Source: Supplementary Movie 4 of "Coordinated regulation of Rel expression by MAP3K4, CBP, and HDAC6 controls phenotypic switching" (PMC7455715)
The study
The authors use cultured mouse trophoblast stem (TS) cells to ask how gene expression is coordinated when cells switch between epithelial and mesenchymal states. They compare wild-type TS cells with TSKI4 cells, which carry kinase-inactive MAP3K4 and were already known to have both epithelial and mesenchymal properties, and they express individual NF-κB family members in TSKI4 cells.

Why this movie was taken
It shows TSKI4 cells transduced with a lentivirus expressing human RELB and selected with puromycin (TSKI4RB cells). Other movies in the set show wild-type TS cells and TSKI4 cells carrying a doxycycline-inducible human REL construct, without or with doxycycline. Cells are on 6-well plastic dishes at 37 °C and 7% CO2. The single greyscale panel looks like phase contrast; no fluorescent marker is described. It is a stitched 3 x 3 field taken with a 20X objective, stated as every 5 min for 28 h; the printed clock runs from 0:00:00 to 27:39:12 (h:min:s). Scale bar 300 µm.

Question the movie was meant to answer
What shape do TSKI4 cells expressing RELB have, and how, if at all, do they move over about a day?

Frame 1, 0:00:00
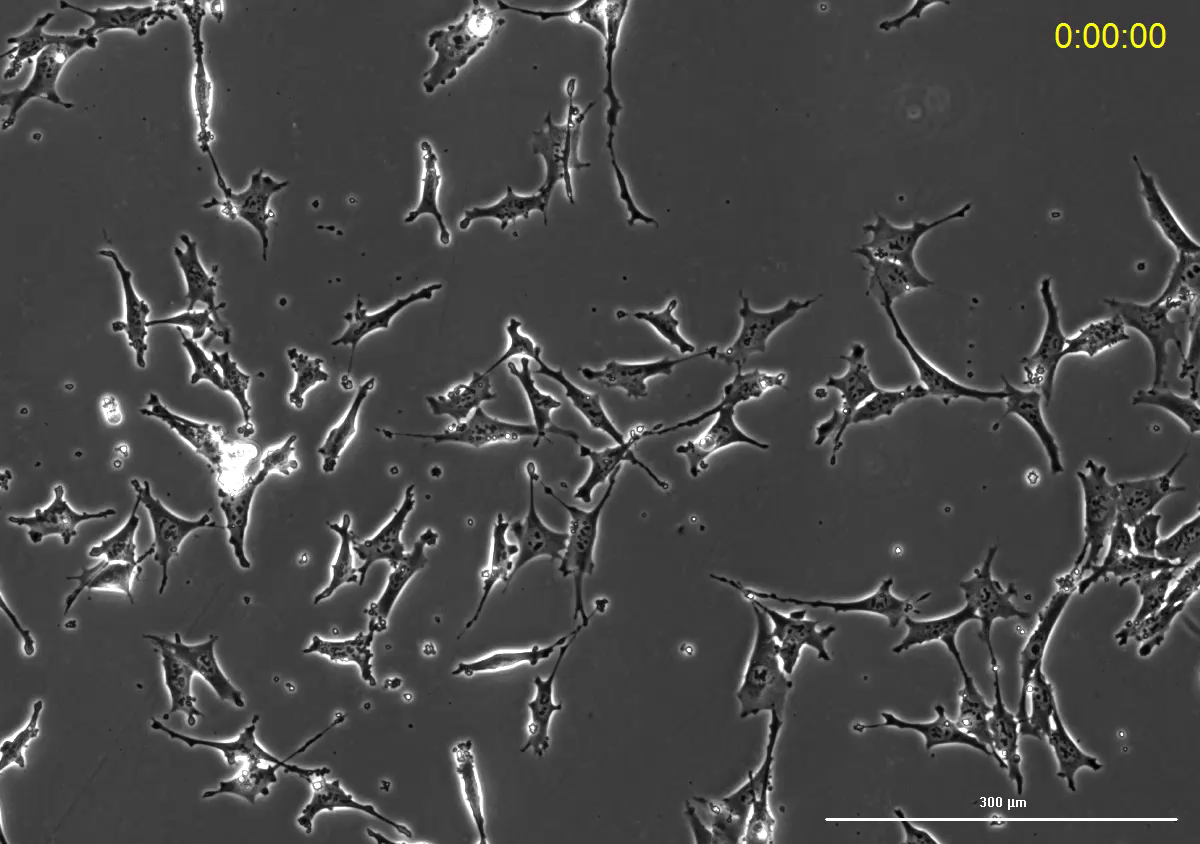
Trophoblast stem cells, the precursors of the placenta's trophoblast lineages, normally grow as cohesive epithelial colonies held together by E-cadherin junctions, and become invasive as they differentiate. In TSKI4 cells, the loss of MAP3K4 kinase activity has already shifted this program to a mixed epithelial-mesenchymal state. Here they also express human RELB, an NF-κB transcription factor that usually works with p52 in the non-canonical pathway. The movie asks what shape and motility accompany that added factor.

At the start, the population looks largely mesenchymal. Most cells are spindle-shaped or stellate, drawn into tapering processes that make many of them roughly 50 to 130 µm long, and they leave wide areas of plastic bare. Concave edges between the attached tips suggest that contractile cytoskeleton is pulling against a few discrete adhesions. Neighbours mostly touch at their tips or along short flanks, forming chains and loose groups, with a denser group at one side of the field; no smooth-edged epithelial sheet is present. A few cells are rounded and strongly refractile, so they are thick and weakly spread, whether dividing, dying or piled up. Puromycin selection and low density may also influence shape, and one frame cannot show whether these protrusions drive migration.

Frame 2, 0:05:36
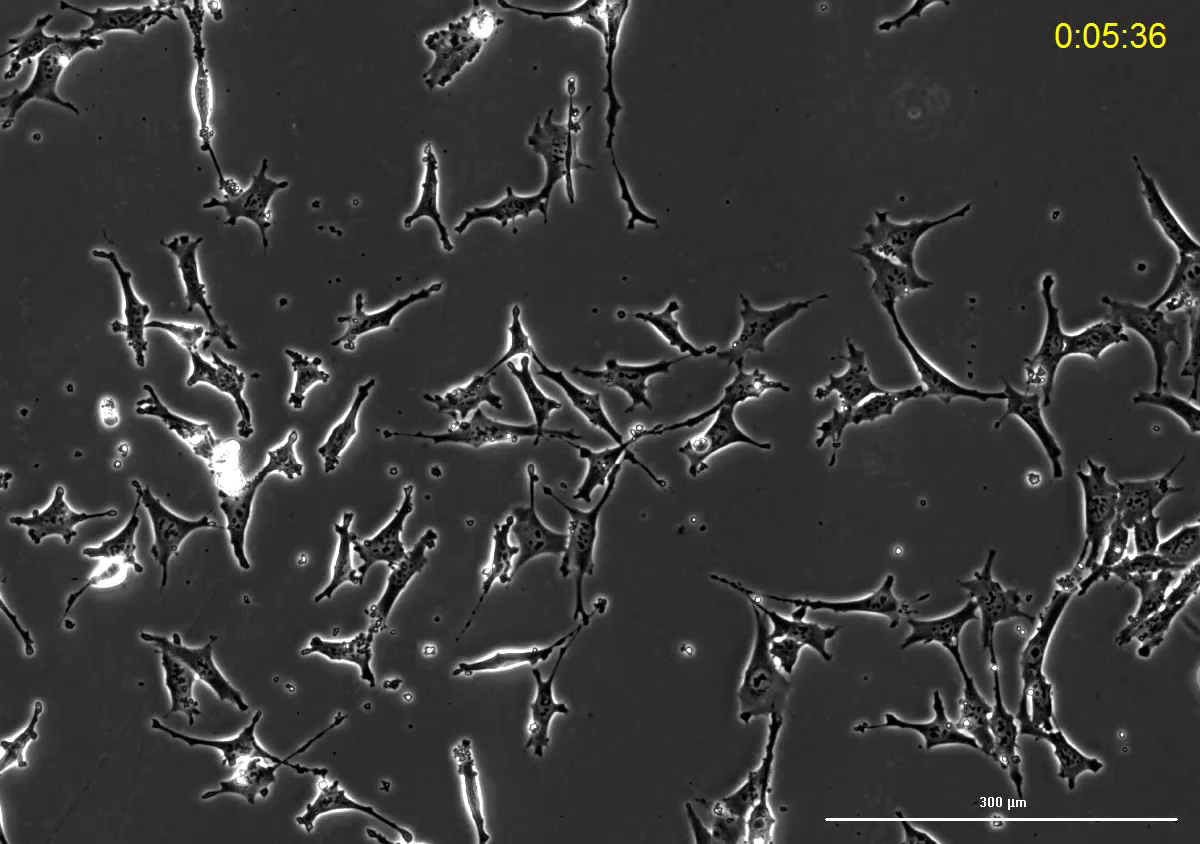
The cells remodel their edges within minutes, while most cell bodies stay almost where they were. One spindle cell on the left side withdraws a thread-like process: the small refractile cluster at its tip comes back about 30 µm to the cell margin while the body barely shifts. Recoil at 5-6 µm/min suggests that the distal adhesion let go and contractile tension, probably actomyosin, pulled the process in. Nearby, another elongated cell spreads one previously narrow end into a broad, ruffled edge, consistent with actin-driven protrusion there.

A cell in the small group at lower left becomes much more refractile, so it has thickened and is pulling off the plastic. This could be mitotic rounding, simple contraction or early death; no division is visible yet.

The protrusions noted at the start are therefore dynamic, but one interval cannot separate exploratory extension and retraction from persistent migration. The population's spindle and stellate shapes and loose contacts persist.

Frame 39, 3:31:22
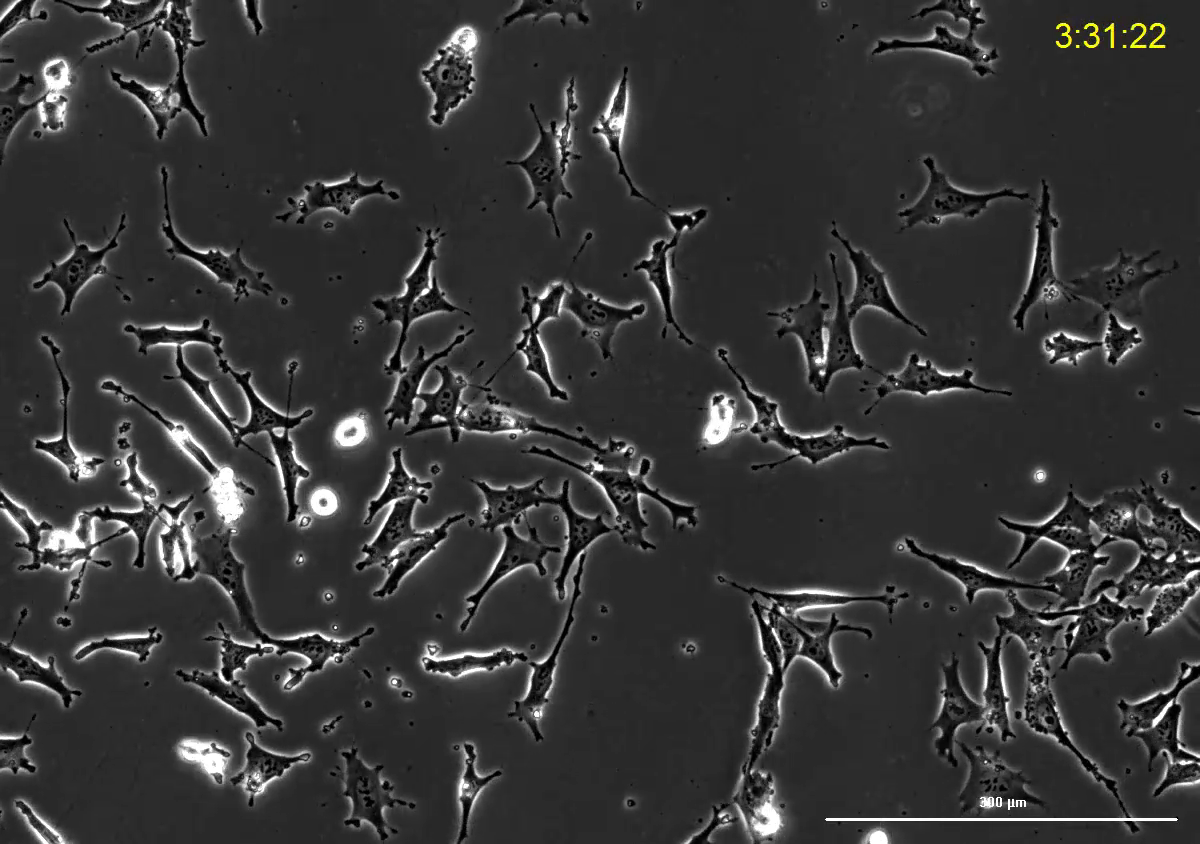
The RELB-expressing cells now show real migration as well as edge remodelling, and they keep dividing. They mostly move as individuals and in bursts: near the upper left, a stellate cell detaches from the tip of a chain and carries its body about 60 µm across bare plastic, nearly all of it in the first hour and a half. It trails a long tail that is pulled in by about 2:00, then it barely advances. Front protrusion followed by delayed rear release probably sets this stop-and-go movement. The radial group near the centre rearranges as its cells slide past one another, make new tip contacts and break old ones. Such brief adhesion favours weak, easily released junctions, although junction proteins are not visible. Some spindle cells barely leave their place, and the right-hand group stays crowded.

Toward the right, an elongated cell rounds into a bright doublet and leaves two small, ruffled daughters that are already separating. The rounding cell noted earlier at lower left probably divided too, since two small spread cells replace it within about 70 minutes. By contrast, the bright clump at left never respreads, so it is more likely piled or dying cells than mitosis.

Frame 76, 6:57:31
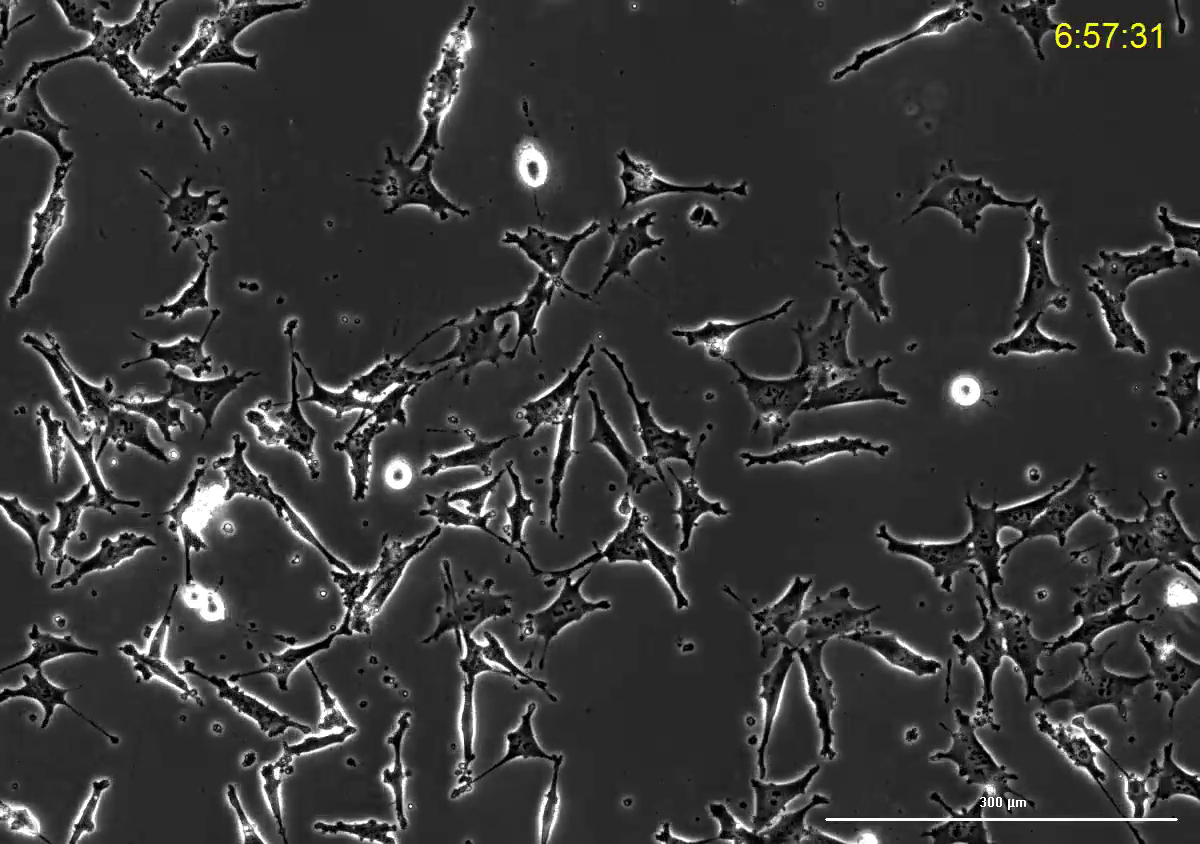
The population is cycling actively as it migrates, and its daughters go straight back to the mesenchymal shape. Around 5:00-5:30 about seven cells are round or paired at once. Near the bottom left, a stellate cell still spread at 4:40 is round by 5:14, a doublet by 5:31 and a ruffled pair by 5:48; two separate spindle daughters have replaced it by about 6:15. The broad, flat cell below the persistent bright clump has also pulled in and is now a bright doublet, probably just divided. At the upper centre and right, two spread cells have rounded within the last half hour, leaving thin threads that look like mitotic retraction fibres. Most isolated round cells are therefore probably mitotic, whereas the clump still has not respread.

Motility can also be persistent: the stellate cell that left its chain earlier resumes and glides about 60 µm in one direction, at roughly 18 µm/h, until it meets a neighbour. Yet the spindle-and-stellate pair at upper right stays almost in place. More cells touch, but mostly at tips and short flanks, so contact has not yet produced a cohesive epithelium.

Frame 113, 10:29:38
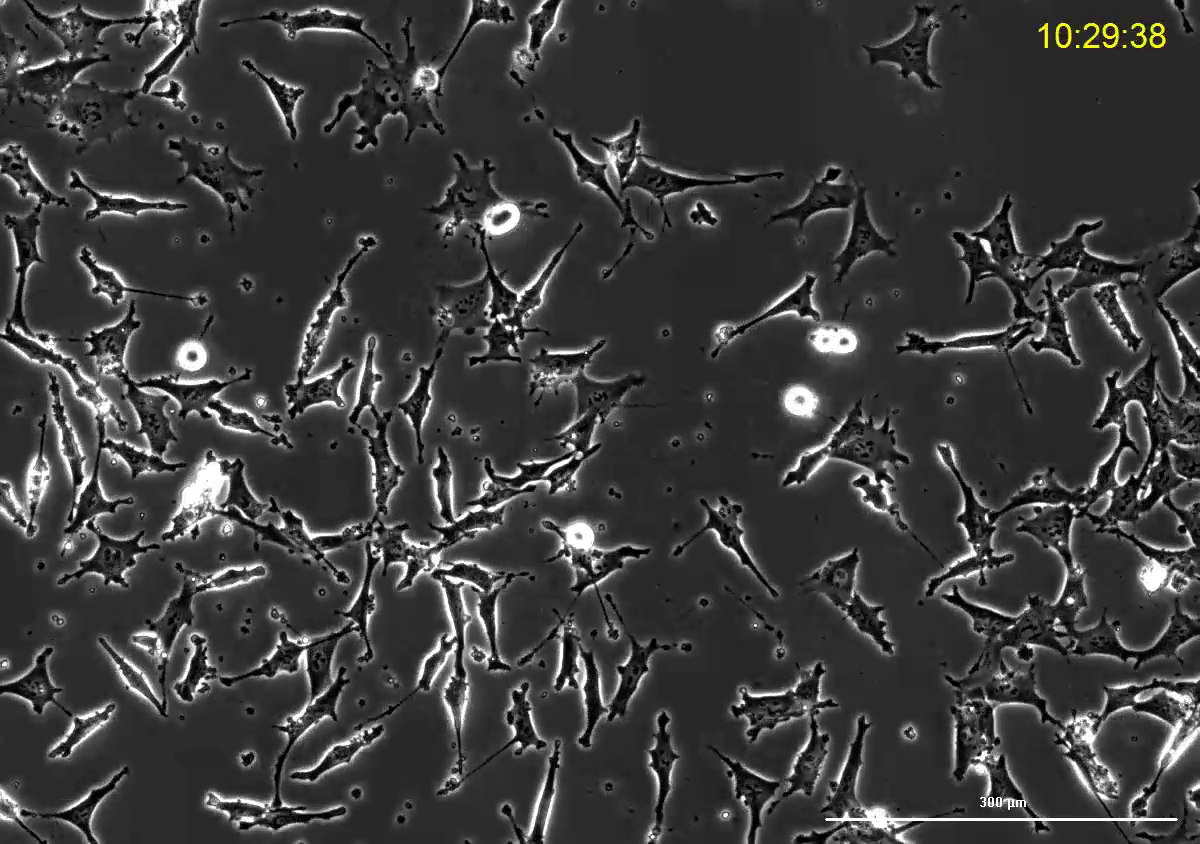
The RELB-expressing cells complete divisions within about an hour, and their daughters return to protrusive shapes, adding to the population without building a sheet. In the upper right, a stellate cell still spread at 8:46 is round at 9:21, replaced by two ruffled daughters at 9:55, and these have flattened against neighbours by 10:29. Both cells that had rounded at upper centre and right were elongating into pairs by about 7:20 and have since re-spread, supporting the mitotic reading.

One round cell near the centre is an exception: it stays round from about 8:46 to now. It may be delayed in mitosis, dying or poorly attached, so rounding alone does not prove division.

The earlier radial group has dispersed, while cells left of centre slide together into a branching network of tapered tips around bare plastic. Adhesion evidently captures neighbours, but continuing rearrangement suggests that contacts turn over before becoming broad junctions. Shape is also plastic: the refractile spindle at upper left flattens into a broad stellate cell, probably by spreading new adhesions.

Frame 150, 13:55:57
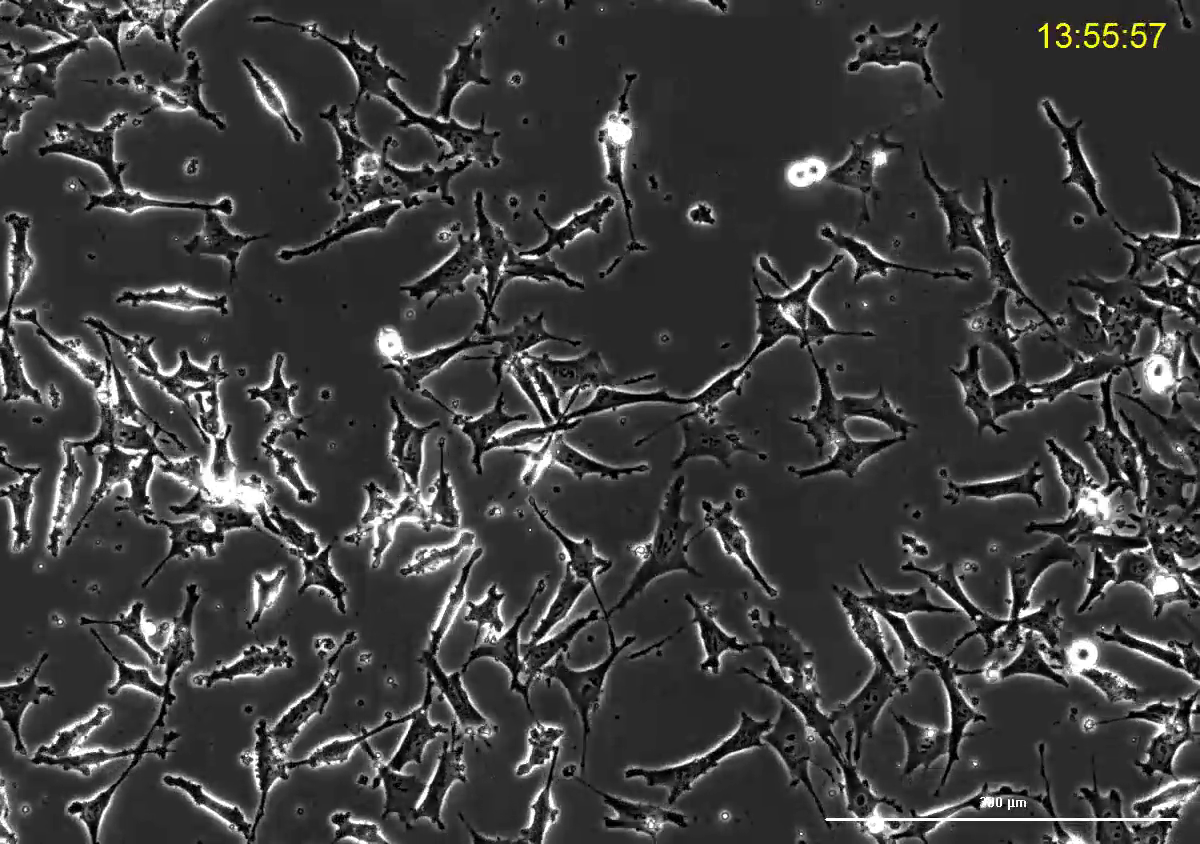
The RELB-expressing cells pass through a busy spell of division and then resume migrating as protrusive individuals. Between 10:58 and 11:32 roughly ten cells are round or paired at once; by 12:07 most have flattened. Left of centre, a stellate cell at 10:29 is round by 10:58, a blebbing pair at 11:32, and is replaced by spread, pointed cells at 12:07. For the area the cells cover, this is about the same mitotic load as near 5:20, so chance and rising numbers can explain it without cell-cycle synchrony. The slow round cell near the centre is no longer round by 11:32, so it was not permanently arrested, though its outcome is unclear.

The branching network left of centre has largely come apart, while tapered cells right of centre have linked end to end into a chain over 200 µm long. This supports contacts that form and release rather than mature into a sheet. Increased numbers have narrowed the gaps, yet even crowded cells on the right remain spindle-like and overlapping, so density alone has not restored epithelial packing.

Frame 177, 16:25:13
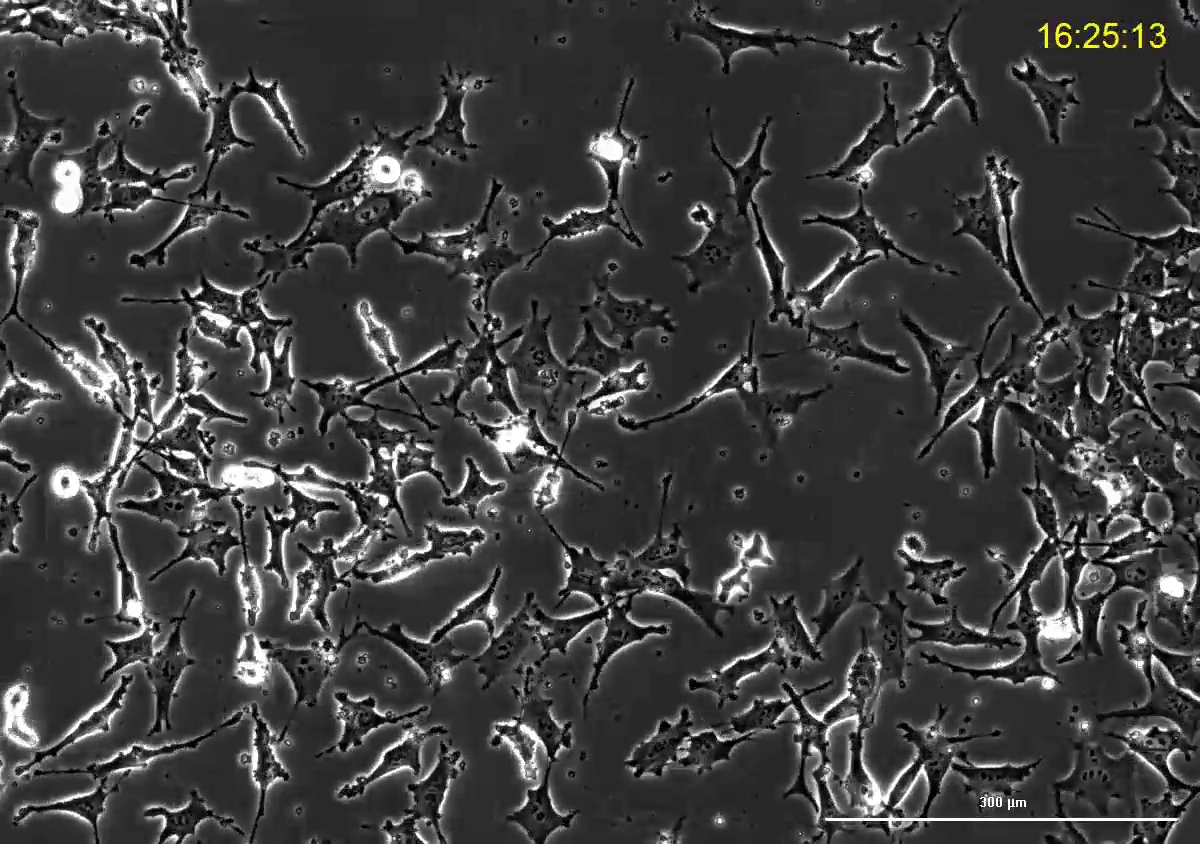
The RELB-expressing cells keep linking and unlinking while new divisions add cells. The end-to-end chain right of centre has broken up by about 15:04, leaving a wider patch of bare plastic. Left of centre, a spindle cell becomes stellate and reaches a partner from the group above at 15:33, but a gap separates them again by 16:25. Contractile pull probably outcompetes these small, tip-based contacts before they broaden.

Near the upper right, a spread stellate cell rounds by 14:47, is a doublet at 15:04, and has become two separate, protrusive daughters by 15:33. At least five isolated cells are round at 16:02; several are paired or ruffled by 16:25. Division is thus as frequent here, for the area the cells cover, as it was around 11:00, which argues for continuous cycling rather than a synchronized burst.

At upper centre, a bright body stays on a tapered cell throughout, too long for the roughly hour-long divisions seen here; it is probably a weakly attached or dying cell.

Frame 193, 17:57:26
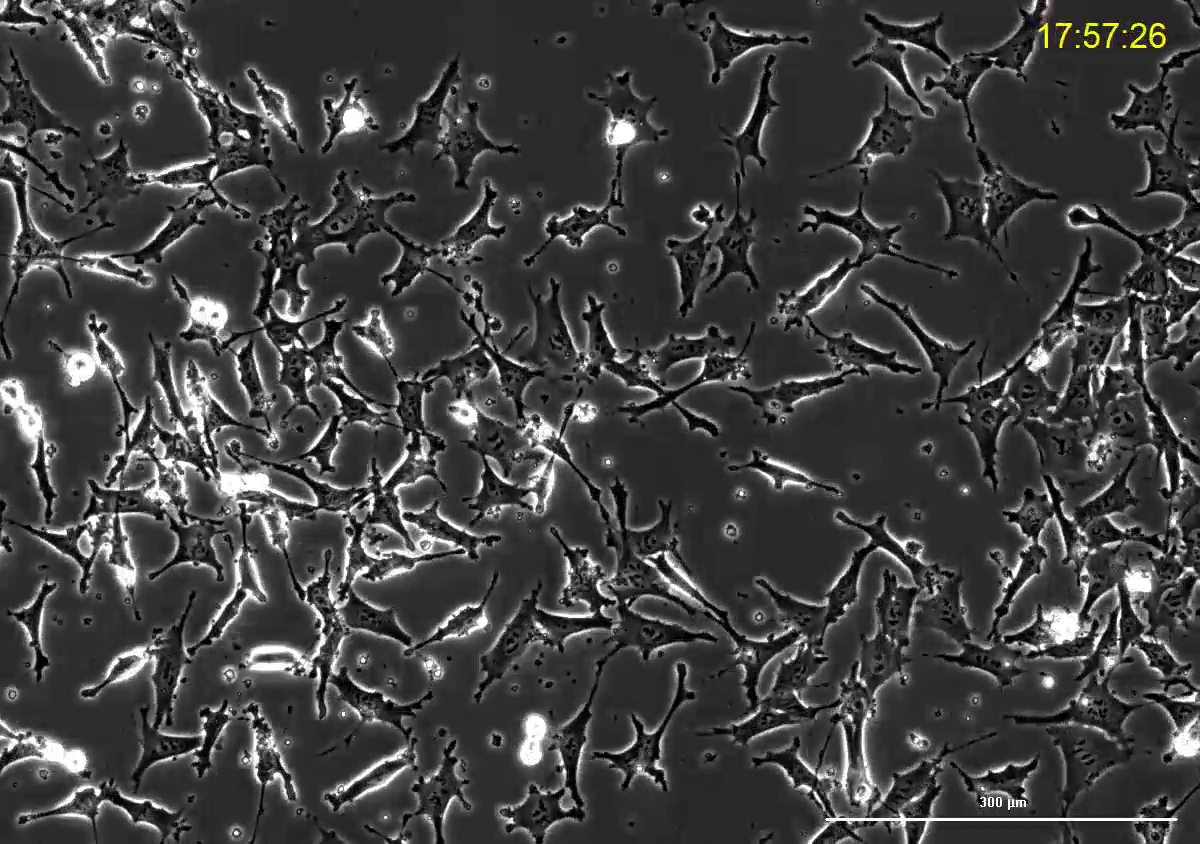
The RELB-expressing cells now show that mitosis also disperses them: daughters part quickly, crawl, then slow. The ruffled cells right of centre, probably just divided, separate, and one moves about 60 µm into the bare patch by 16:53. It lengthens into an isolated spindle and barely travels over the next hour. That early burst, covered in under half an hour and much faster than the crawling seen earlier, probably combines re-spreading with a push away from its sister, so it should not be read as sustained migration.

Division stays frequent. A spindle cell at lower centre pulls in by 17:11, is round by 17:28 and a doublet by 17:57. Left of centre, a cell still elongated at 17:28 is a doublet half an hour later. The round cell at left has become small, spindle-like cells by 17:28.

Meanwhile, the star-shaped cluster at left loosens into separate spindles, and two narrow cells at upper right flatten into stellate forms. The bright body at upper centre persists while its host reshapes, supporting an attached, non-mitotic body.

